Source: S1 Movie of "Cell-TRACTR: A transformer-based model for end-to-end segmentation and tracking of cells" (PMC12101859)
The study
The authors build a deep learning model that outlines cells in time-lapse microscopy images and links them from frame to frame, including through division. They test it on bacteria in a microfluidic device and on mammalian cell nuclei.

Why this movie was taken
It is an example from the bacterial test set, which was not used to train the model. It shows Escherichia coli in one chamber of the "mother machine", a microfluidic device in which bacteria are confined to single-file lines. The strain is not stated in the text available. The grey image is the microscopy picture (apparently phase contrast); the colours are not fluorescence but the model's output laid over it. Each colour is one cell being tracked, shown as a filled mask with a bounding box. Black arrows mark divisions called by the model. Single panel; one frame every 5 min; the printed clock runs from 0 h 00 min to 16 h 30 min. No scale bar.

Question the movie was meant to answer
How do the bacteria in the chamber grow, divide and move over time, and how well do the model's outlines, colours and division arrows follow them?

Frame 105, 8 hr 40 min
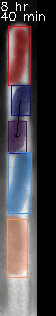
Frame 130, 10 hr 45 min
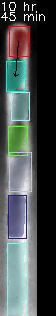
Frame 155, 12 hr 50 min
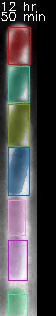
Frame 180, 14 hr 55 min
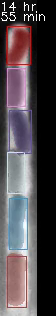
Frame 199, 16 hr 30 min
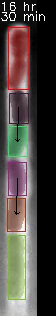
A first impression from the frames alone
Late in the movie the sister with the younger pole divides first, even when born no longer. Seen: from 13:15 to 14:35 the mother's newest daughter, born no longer than she was, divided one frame before her in three consecutive cycles. At 16:30 the mother's 16:10 daughter has divided and the mother has not. In the adjacent pair born at 16:10, the inner sister has divided and the outer one has not. Inference from the pedigree: in each of these pairs the first to divide is the cell whose non-newest pole is younger. The 15:25 pair tied. Earlier the order was mixed: the mother went first around 6:10, 8:10 and 10:05, and the daughter first at 7:15 and 8:40. A sister born shorter should take longer under the adder, so size correction points the wrong way. A pole-age effect that emerges with time, or chance in five cases, could explain it.

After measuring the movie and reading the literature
Late younger-pole-first divisions: one unproven streak
In the last quarter of this movie the sister bacterium with the younger end was marked as dividing first in 10 of 13 pairs, usually by one five-minute frame, but not earlier in the movie (11 of 38), so a chance streak on top of a known weak bias is the safest reading.

What is missing comes first. The claim needs late sister pairs from other chambers, with checked division frames. Only one other bacterial movie is available, it has 70 frames, and its ground truth leans the other way: mother first 6, tie 3, daughter first 1.

In a mother machine the cell at the closed end keeps the oldest pole; her daughter takes a younger one; when that daughter divides, the inner granddaughter holds the younger non-new pole. The listed events are real in the overlay: four successive daughters precede the mother (159/160, 167/168, 175/176, 184/186), the 15:25 pair ties, and at the last frame the daughter and the inner granddaughter have divided while their sisters have not. Pole assignment holds.

The full pedigree gives 51 usable pairs. From frame 152 on, the younger-pole sister leads 10, the older 2, one tie: stronger than the reader reported. Before that the count is 11, 16, 11. Over the whole movie there is no bias (21 vs 18, p=0.75).

Is the late streak more than chance? Results disagree. For it: the trend (p=0.004, pairs treated as independent) and an end-streak scan (p=0.01; 0.02 when whole cycles are shuffled). Against it: the window was picked after looking, and a streak in any window and direction is not rare (p=0.07; 0.13 by cycle). Most gaps are one five-minute frame (22 of 27 mother/daughter gaps are at most that). In S3 the model checks of 33 divisions one frame late, and the authors call placement subjective. Yet correcting at that error rate usually leaves the late mother/daughter order standing, so timing error alone does not dispose of it.

Cause is untested. Daughter boxes are shorter at the division frame but nearly level soon after, and the sister longer before division tends to go first, so the adder argument is insecure. Fitted growth does not favour the daughter, and its difference does not change with time.

A young-pole advantage is known. PMC6137065 measured these same pair types in the same device; PMC546039 found the new-pole cell first in 54% of untied pairs, too weak to show in 39. PMC6792439 found slowing with generation but no change in the old/new difference, against emergence with time.

I favour a chance streak, possibly with that weak bias beneath (0.65). A late-emerging pole effect in this chamber is not excluded (0.10). The authors' 29 ground-truth test movies could decide it.

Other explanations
Alternatives to chance:
1. Pole-age effect that appears or grows with time, about 0.10. For: the late 10 to 2 and the trend; the mother's fitted elongation falls with time (rho=-0.55, p=0.003). Against: the daughter's interval lengthens too (7.1 to 7.9 frames, rho=0.39, p=0.047); daughter-minus-mother growth does not change with time (rho=0.07) and the mother's fitted growth is, if anything, faster (p=0.03); published mother-machine data show no polarity-by-generation interaction.
2. Constant young-pole advantage alone, about 0.10. For: known direction. Against: among the first 12 mother/daughter pairs mothers led 8 to 2; S3 leans mother-first.
3. Length: the longer sister divides first, about 0.10. For: daughter/mother length ratio before division correlates with order (rho=0.40, p=0.04, uncorrected). Against: rough lengths; birth-length difference does not predict order (p=0.32).
4. Late calls for the dark, bent mother at the closed end, about 0.05. For: S3 mother called late once; at frame 159 her box stops short of her mask. Against: no septum visible in her at 159, 167 or 175, though the overlay limits this test; does not explain inner/outer pairs.

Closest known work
PMC6137065 (opened): nearest. Mother machine, exactly these pair types. The mother's new daughter doubles faster than she does (OO/ON, df=555), and the inner granddaughter faster than the outer (NN/NO, 105 pairs, p=0.023) despite being farther from nutrient. Differs: doubling time from elongation, not who divides first.
PMC6792439 (opened): mother machine, 20 channels; old-pole daughters slower; doubling time rises over generations, but the old/new difference does not change with generation.
PMC546039 (opened): microcolonies, 2-min sampling; about 15% ties, otherwise new-pole cell first 54% of the time.
PMC11578582 (seen in search only): ribosome asymmetry.
Left as new: only the switch from no lead to a younger-pole lead late in one chamber, which is unproven.

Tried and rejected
My first view, that one-frame call errors could explain the streak, was weakened by my own correction test. Automatic lengths include tilt and box gaps after birth; rough support only. Intensity profiles for an uncalled septum were blocked by overlay and resolution. Most pairs born to granddaughters leave before dividing and were dropped. The needed test, many late chambers with ground truth and finer sampling, cannot be run here.

